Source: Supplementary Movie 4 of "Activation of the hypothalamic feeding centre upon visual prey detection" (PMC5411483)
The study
The authors use Gal4 lines to express a calcium sensor in chosen brain regions of zebrafish larvae, and ask which regions are involved in seeing and catching prey.

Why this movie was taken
It belongs to the description of cells labelled in the pretectal area by the Gal4 line gSAIzGFFM119B. The line also labels other areas, including dorsal forebrain, olfactory bulb, optic tectum and cerebellum. A previously unfed 6 dpf larva expressing GCaMP6s (brighter when calcium rises) is held in agarose, with the agarose around the head removed, and a single paramecium swims in the chamber. Epifluorescence, greyscale; the methods give about 33 frames per second for embedded larvae. No clock or scale bar is printed, and playback speed is not stated. Left: whole view. Right middle: enlarged head with circled measuring regions. Right top: traces, drawn as the movie runs, with unnumbered axes. Green and magenta: left and right pretectum; black and blue: left and right cerebellum. Overlaid text is the authors' label.

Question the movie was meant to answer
Does the signal in the pretectum and cerebellum change in relation to the paramecium's position and the larva's eye movements, and if so when and on which side?

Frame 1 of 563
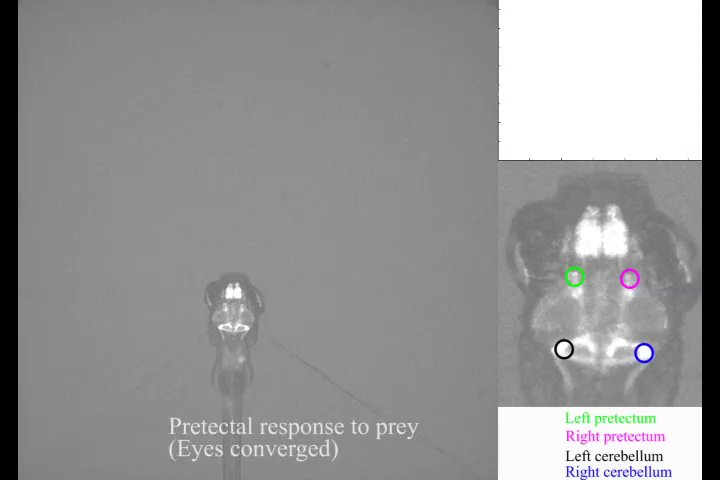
A 6 dpf zebrafish larva is held in agarose with its head exposed, so it can see and move its eyes while its brain is read out through GCaMP6s. From other work, retinal ganglion cell axons cross the midline in larval zebrafish, so prey seen by one eye should first drive the opposite pretectum and tectum. Pretectal neurons receiving small-object signals are thought to help trigger hunting, which begins as both eyes rotate nasally and their visual fields overlap in front. The experiment asks whether pretectal calcium follows the paramecium's position, the eye movement, or both, with the cerebellum measured alongside.

At this moment only a starting level can be read. The dorsal forebrain lobes and cerebellum are brightest, the paired pretectal clusters are smaller and dimmer, and the tectal lobes behind them are faint. These differences probably reflect how many cells express the sensor, and how strongly, more than how active they are; near-saturated cerebellar signal could also mask small rises. The traces are still empty, so no response can be claimed. No paramecium can be identified with confidence. "Eyes converged" is the authors' label; one frame, with no earlier eye position for comparison, cannot show a convergence movement.

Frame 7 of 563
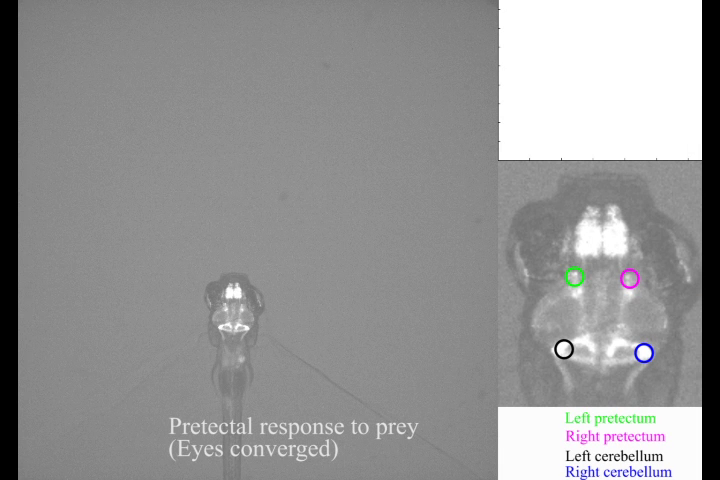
The larva's state cannot yet be followed, because this stretch shows one exposure held on screen. Frame 7 repeats frame 1 apart from small compression changes, without the frame-to-frame camera noise a running recording would carry. The still eyes and steady GCaMP6s signal therefore say nothing about whether the pretectum or cerebellum is quiet.

What can be read is a posture. The left eye points outward and the right eye is turned inward, so the pair is directed toward the larva's left instead of being strongly converged in front. The traces are blank, and no speck in the water can be identified as a swimming paramecium. A baseline for judging pretectal activity needs frames in which time is actually passing.

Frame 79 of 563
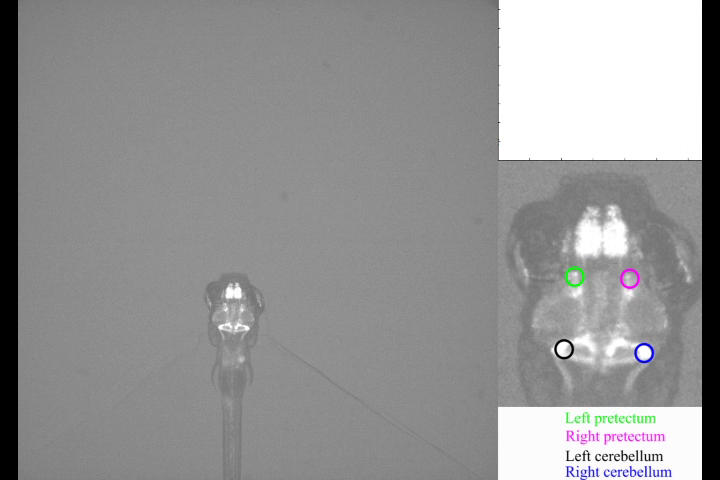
The recording has only just begun, so the larva's activity still has no measured history. The picture stays frozen until about frame 77 and fresh camera noise appears only from frame 78, when the title goes. The stillness up to here is therefore not a 2 s baseline, and no GCaMP6s response could have risen or faded unseen within it.

In the first live frames the left eye is turned outward, the right eye inward, and the trunk is straight. The pretectum and cerebellum sit at their starting levels, the traces have barely started, and nothing in the water can be identified as a swimming paramecium. This is the starting point against which later pretectal changes can be judged, though so short a stretch cannot show how much the signal fluctuates at rest.

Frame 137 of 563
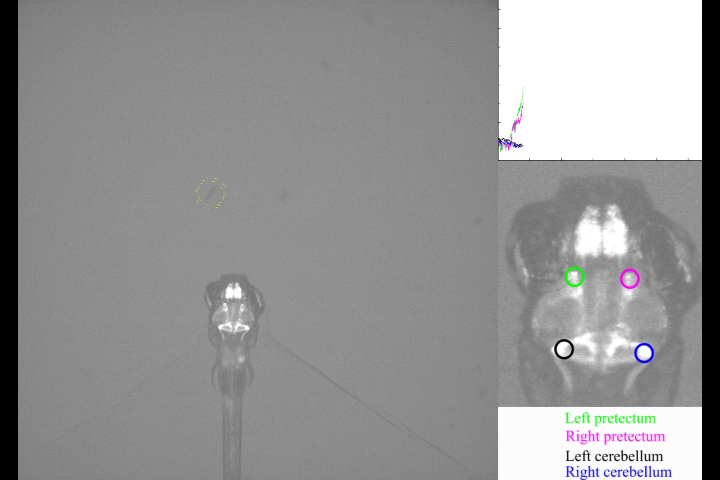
The pretectum on both sides becomes active as a paramecium swims through the water in front of the larva, while the cerebellum stays near baseline. The prey, marked by the authors' dashed ring, enters far ahead and about 20° to the right, crosses the midline near frame 118, and is now nearly 30° to the left, about one and a half head widths from the snout. The left pretectal GCaMP6s signal leaves baseline near frame 105, with prey about 10° to the right; the right follows near frame 110, roughly 0.2 s later.

The left keeps climbing and ends higher. The right nearly pauses as prey crosses the midline, then steepens from about frame 131, with prey about 15° to the left. Crossed input could explain both features, with the right eye leading on the left side and the left eye adding drive to the right side later. The response is still shared by both sides, so frontal prey may reach both eyes or the two sides may exchange signals; GCaMP6s lag also blurs matching to prey position. Parts of both tectal lobes brighten faintly too.

Neither eye visibly rotates, so the rise is unlikely to result from a convergence movement. It fits prey detection better, though preparation for hunting remains possible. The flat cerebellar traces argue against a general brightness change, but display saturation could hide small rises in the picture.

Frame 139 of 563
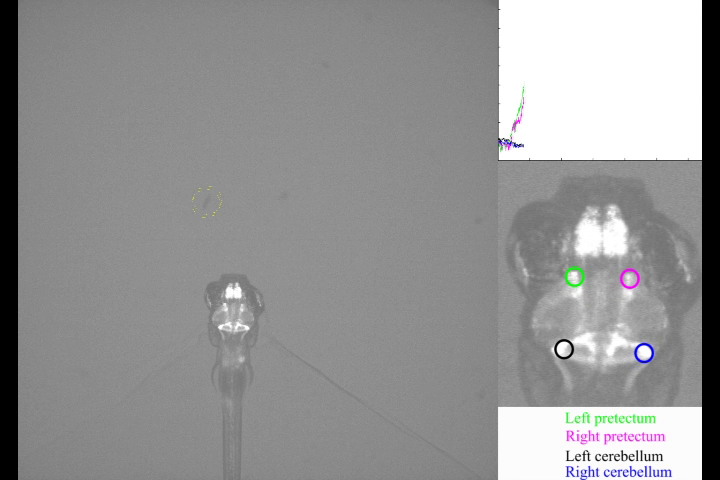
The pretectum keeps activating on both sides as the paramecium slides across the larva's left front. Over these two frame steps the prey moves from about 28° to 33° left of straight ahead and comes only slightly nearer the snout. Left and right pretectal signals each gain roughly another sixth of the rise they had already made, with the left still higher. The cerebellar traces remain low.

Neither eye rotates and the trunk stays straight, so the strong pretectal signal is still growing without a visible convergence movement. The interval is only about 0.08 s, too short for GCaMP6s to report a new burst fully, so the calcium level mostly reflects what the neurons saw slightly earlier. The left side's continued lead therefore need not contradict crossed input, even though the prey is now clearly on the larva's left: it may be left over from the time when prey was on the right.

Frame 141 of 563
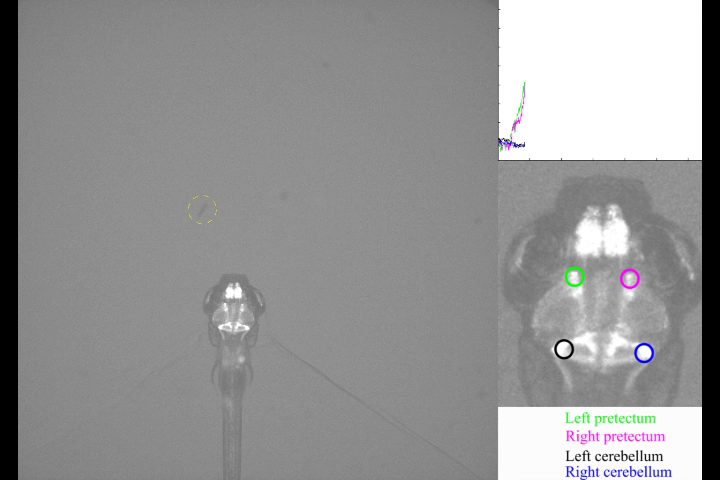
The larva now rotates its left eye nasally, bringing both eyes into a converged, hunting-like posture while the paramecium is close to its nearest point, about 37° to the left and one and a half head widths from the snout. The left eye's rostral side swings toward the midline by nearly 20° within about two frames (roughly 0.08 s), while the right eye, already turned inward, adds only about 4°. This fast step fits a saccade, presumably driven by oculomotor neurons pulling the medial rectus, and probably increases binocular overlap in front. The trunk stays straight.

The order matters: pretectal calcium began climbing 30-35 frames earlier, about 1.2-1.4 s, so this eye movement cannot have caused that rise. The activity could reflect prey detection, a command to hunt, or both; one event cannot show that it triggers convergence. Both pretectal traces remain high, and GCaMP6s is too slow for a saccade-linked burst to have shown fully yet. The authors' label 'Eyes converged' therefore fits this event in the trial, not the larva's starting posture.

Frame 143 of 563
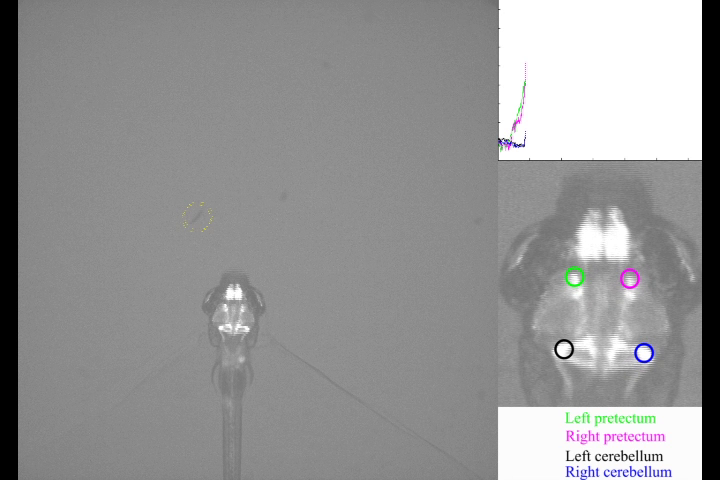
The larva follows its eye turn with a motor effort, probably an attempted swim. Its whole brain is pulled tailward together, by about 8% of the distance between pretectum and cerebellum, while the snout outline juts forward, as if the head pitches or the mouth opens. Forebrain and cerebellum look doubled because video fields from two moments mix. Neither eye turns measurably further, so the convergence step was already complete. The visible trunk stays straight, since agarose restrains it; in tethered larvae about nine in ten convergent saccades come with a tail movement (PMC6783268), which fits this reading. The paramecium slides farther left, to about 42°, without coming nearer.

The right pretectal trace and the cerebellar traces step up abruptly together. That is much faster than the preceding pretectal climb and too fast for GCaMP6s alone, so tissue shifting beneath the fixed measuring regions probably contributes. Real motor-related cerebellar activity remains possible, but only a rise that outlasts the jerk and decays slowly would support it. The earlier pretectal climb is unaffected, since it came while the head was still.

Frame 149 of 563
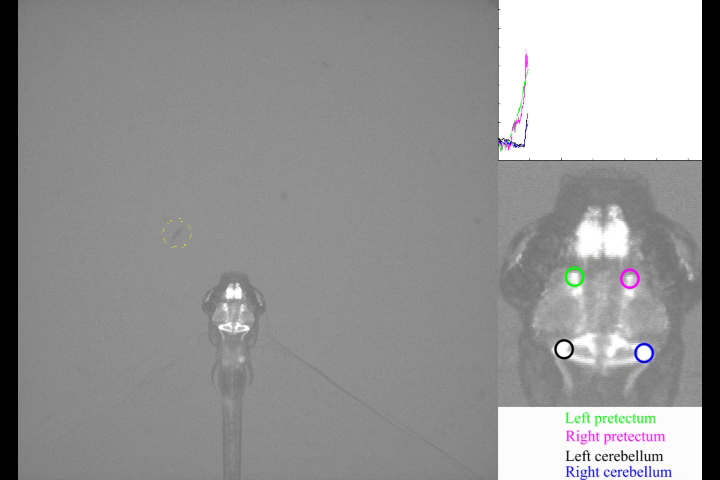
The cerebellum now joins the response as the larva, its eyes held converged, continues its motor effort. The brain springs back and is pulled tailward again at frame 147, less strongly, so this looks like repeated effort instead of one jerk; by frame 149 most of that pull has relaxed. Both cerebellar traces climb steadily throughout, even as the displacement falls to about a fifth of its first peak. Over about 0.24 s, a climb that does not follow tissue position fits GCaMP6s reporting a burst fired around the eye turn and attempted movement. Tissue displacement may explain the first step, but not the continued rise. The cerebellum could be receiving a copy of the motor command, feedback from the movement or visual signals; timing alone cannot separate these.

Pretectal signal stays high on both sides, with the left still rising and the right now above it. The paramecium has swept to about 56° left at nearly unchanged distance from the snout, so crossed input from the left eye could favour the right pretectum, but its lead began with the jerk and is not yet clean evidence. The trunk stays straight.

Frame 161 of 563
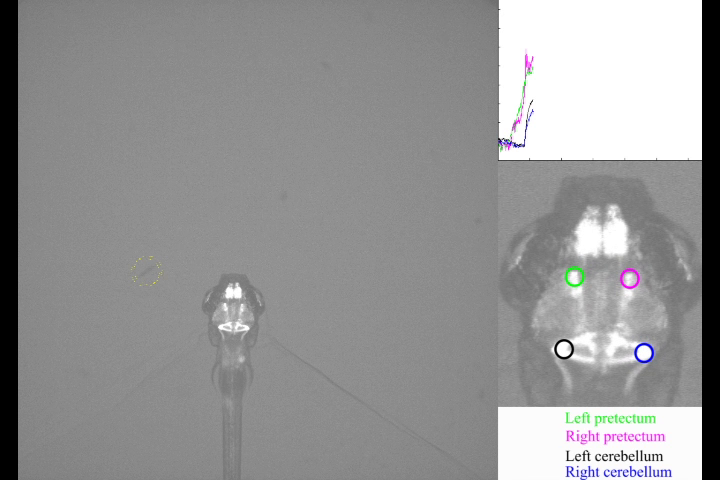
The cerebellum's activation now looks more like a real calcium response. After one last small tailward pull at frames 150-151 the brain is nearly still from about frame 153, yet both traces keep climbing over this 0.5 s interval and then begin to slow, with the left above the right. That fits GCaMP6s integrating firing that began around the eye turn and attempted movement better than it fits displacement, though decay has yet to be seen.

The pretectum stops climbing steeply but stays strongly active: the left levels off, while the right dips, partly during the last pull on the tissue, and recovers above it. The paramecium passes leftward and tailward to about snout level, roughly 80° to the left and two head widths away, so crossed input from the left eye could sustain the right side. Slow GCaMP6s decay could equally hold both signals up.

The eyes stay converged although the prey has left the space straight ahead, so the hunting posture outlasts frontal prey. The snout outline draws back as the effort relaxes; no tail stroke is visible.

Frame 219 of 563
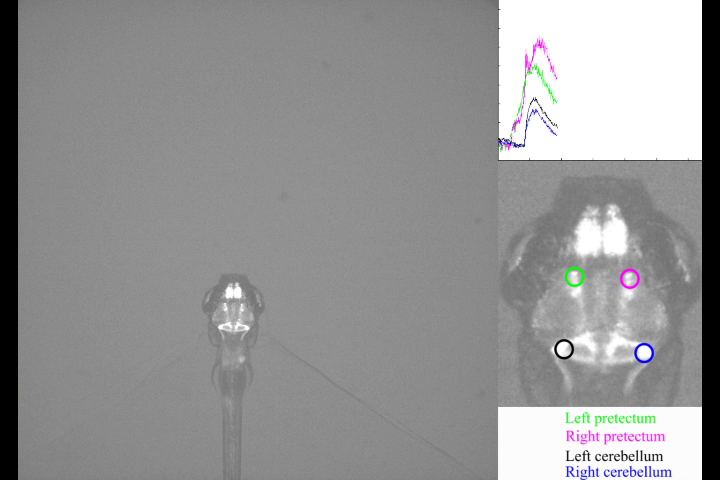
The larva's response now winds down, and the two pretecta do so at different times. The left pretectum peaks first and falls by roughly half, while the right keeps climbing for about another half second before it too declines. During that extra rise the paramecium swims back past the left side of the head, from about 80° to 100° left; it then moves behind the larva and leaves the camera's field near frame 207. With the head nearly still, this supports crossed input from the left eye better than the jerk-linked lead did. The right signal starts falling before the prey leaves, probably as it grows distant and moves toward the rear of that eye's field.

The caudal part of the right tectum stays bright while the pretecta and the rest of the tectum fade. Posterior tectum represents the rear visual field (PMC7550190), so the left eye is probably still following the prey.

Both cerebellar traces peak early and decay smoothly over about 2 s. This supplies the missing decay and favours a calcium transient tied to the eye turn and movement over lasting displacement.

The eyes remain largely converged as all four signals fall, so holding that posture does not require sustained peak pretectal activity. No new strike or tail stroke is visible.

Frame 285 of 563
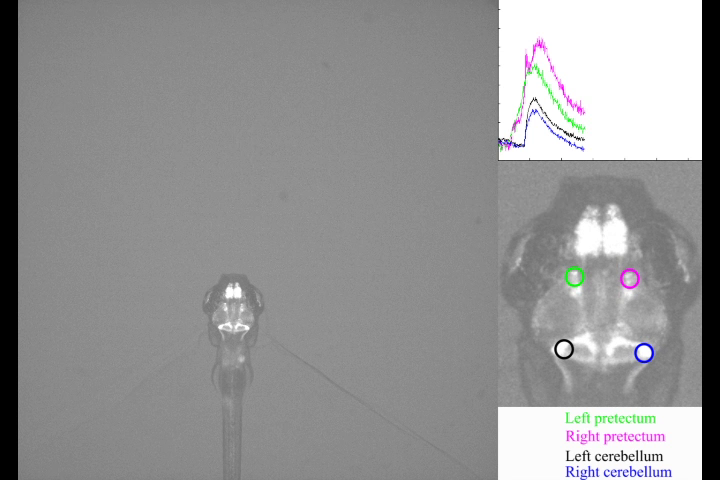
The larva's pretectum and cerebellum keep settling after the prey has left the camera's field, but part of its tectum does not. All four GCaMP6s traces fall smoothly for about 2.6 s, quickly at first and then more slowly. Such a decay fits calcium clearance and sensor unbinding after firing has dropped. The caudal right tectum instead brightens a little further, peaking near frame 230, and is still clearly raised now. It represents the left rear field, so the larva probably still sees the prey beyond the camera's edge.

The cerebellum is back near its starting level, the right side slightly below it, perhaps from bleaching or a small shift. This near-complete return further argues that lasting displacement did not produce most of the cerebellar rise. The pretectum stays above baseline, the right more than the left, and the right trace seems to be flattening. The right side peaked later and higher, so slow decay alone could leave this remainder; weak continuing activity is also possible.

Neither eye clearly rotates outward and the trunk stays straight. The converged posture therefore persists, with no prey in front, while pretectal calcium falls; other circuits, probably oculomotor, may hold it.

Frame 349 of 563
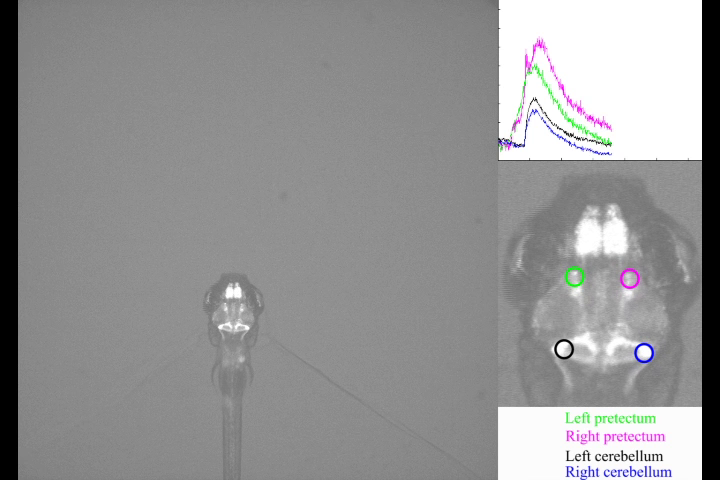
The larva's left eye begins to move again just as its brain activity nears rest. The eye holds its converged angle through most of this interval, about 2.6 s. In the current frame its edge is doubled where two moments mix, while the right eye and brain stay sharp. The left eye is therefore starting to move while the head is still. It may be swinging back outward to end the hunting posture, but its direction needs a later frame.

No pretectal rise precedes the movement, unlike the earlier convergence. The left pretectum is back near its starting level. The right keeps falling but stays above baseline, so the earlier suggestion that it was flattening was premature; its remainder still fits slow decay from a later, higher peak. The caudal right tectum has also faded by about half, so the view of prey behind on the left is probably being lost. Both cerebellar traces have levelled off, the right slightly below its start. GCaMP6s is too slow to show any burst linked to this eye movement yet. No prey is in the camera's field.

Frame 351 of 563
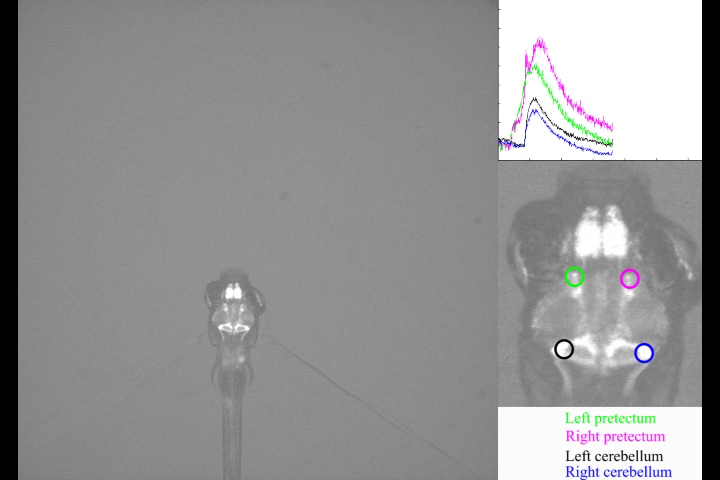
The larva ends its hunting posture by rotating its left eye outward, which settles the direction left open in the last note. The eye's rostral side swings away from the midline by nearly 20° and is already in place by frame 350, so the turn takes only one or two frames (about 0.04–0.08 s). That speed fits a saccade, probably with abducens neurons contracting the lateral rectus as medial rectus drive drops, rather than a slow relaxation. The right eye turns slightly inward in the same step, by about 5°, so both eyes shift toward the larva's left and return to their pre-convergence posture.

A motor effort comes with it: the snout outline juts forward and the brain is pulled tailward, at about a quarter of the size of the first jerk. Convergence lasted about 8 s, mostly without prey in the camera's field. The pretectal traces show no step as it ends, so release came without the preceding pretectal climb seen at onset. The cerebellar traces are just turning up, but with the tissue moving and GCaMP6s slow, that cannot yet be called a response.

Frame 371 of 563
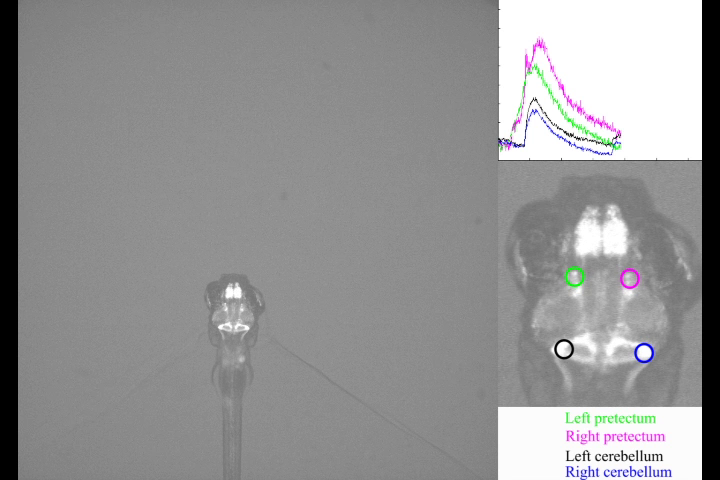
The cerebellum responds again just after the left eye swings outward, while the pretectum does not. Both cerebellar traces turn sharply upward within roughly 0.1–0.4 s of the saccade, then level off, the right reaching about a third of its first rise and the left about a fifth. The left and right pretectal traces show no matching rise and drift slightly lower, and no prey is in the camera's field.

This separates the two regions: here cerebellar signal accompanies movement without a pretectal response. It probably reflects a motor-command copy, movement feedback or the visual shift caused by the saccade. In other larvae most Purkinje cells' simple spikes are driven by tail and eye motor signals (PMC6374073). Eye turn and motor effort came together here, so their contributions cannot be divided.

The steepness calls for caution, because the brain was still displaced tailward during the first frames. It is nearly back in place by about frame 355, however, and the cerebellar signal stays up, so displacement cannot explain the plateau. Slow decay would strengthen the calcium reading. The left eye holds its new outward position, the right stays turned inward, and the trunk remains straight.

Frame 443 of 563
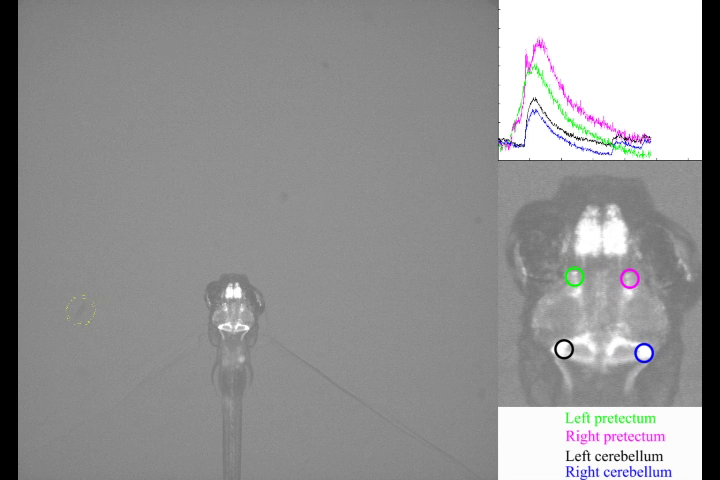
The paramecium returns on the larva's left, but it has not yet set off a clear pretectal response or a new hunt. It is ringed from frame 420, far out and well behind eye level, then swims forward and inward. By now it is roughly level with the eyes, about three head widths to the left. Crossed input from the left eye should favour the right pretectum, yet that trace only flattens near its starting level, while the left sinks slightly below its own. A front-lateral patch of the right tectum is just starting to brighten, so the left eye has probably registered the prey. These pretectal cells may respond poorly to prey this far to the side, or GCaMP6s may not yet have reported weak input.

The cerebellum again behaves differently. The right trace eases after its post-saccade step, giving modest support for calcium decay, while the left barely falls. Both then step up within about 0.2 s of frame 421, the right more clearly. At that moment the snout outline juts forward and the brain is briefly pulled tailward, less than a quarter as far as in the first jerk, while neither eye rotates. The cerebellar step therefore accompanies a motor effort without an eye turn. It outlasts the displacement, although a visual contribution from the returning prey remains possible.

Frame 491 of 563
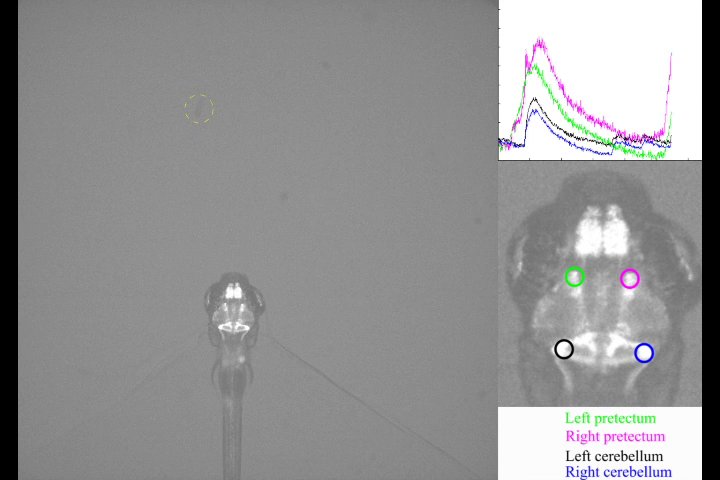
The larva begins a second hunt: its pretectum activates strongly, right side first, and its left eye then turns nasally again. The paramecium swims forward along the left and curves to about 20° left of straight ahead. The front of the right tectum brightens from about frame 440-450, roughly a second before the right pretectum turns upward near frame 474, with prey about 45° left. The left pretectum follows near frame 478, about 0.15 s later, with about half the rise. In the first approach, from the right, the left side led by a similar margin. This reversal supports crossed input, with frontal prey engaging both sides.

Because the tectum responds first, the earlier lack of a pretectal response was probably not a failure to see the prey. Nor was distance the reason: the prey was farther off when the first hunt's pretectal rise began than it was at frame 443. Position or motion in the visual field probably matters more.

The left eye converges at frames 490–491, about 0.65 s after the right pretectal rise began, repeating the earlier order, though not proving causation. The cerebellar traces are at most starting to turn up.

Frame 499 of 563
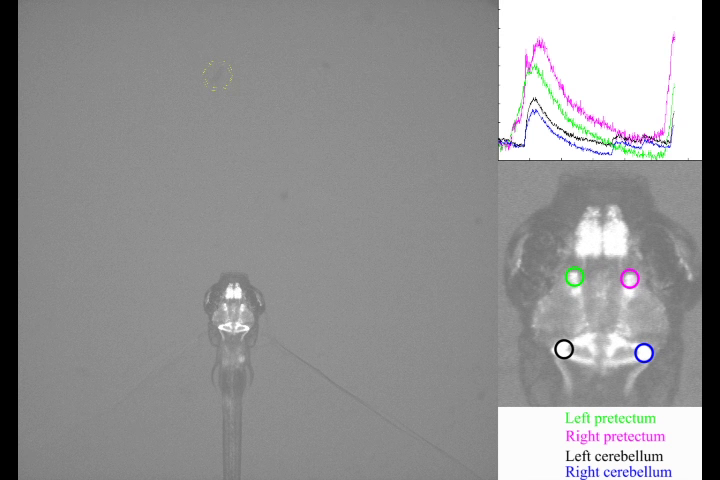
The cerebellum joins the second hunt after the pretectum and with the eye turn and a new motor effort, repeating the order of the first. Both cerebellar traces rise steeply within these 8 frames (about 0.3 s), each reaching roughly two-thirds of its first peak, the left above the right. The snout outline broadens and juts forward from about frame 491, and the brain is pulled tailward, most at frame 494 and again near 498, at about two-fifths of the first jerk or less. The larva is probably trying to swim. The cerebellar rise could therefore reflect a motor-command copy, movement feedback or vision, with some tissue shift adding to its steepness.

Both pretecta climb higher, with the right now around its first peak and the left still below its own. The paramecium meanwhile swims farther away, to about 13° left, so proximity does not explain the continued rise; GCaMP6s lag, frontal position or hunting-related activity could. The tectal lobes also look somewhat brighter, suggesting wider visual recruitment, though they have no trace. The eyes remain converged and the trunk straight.

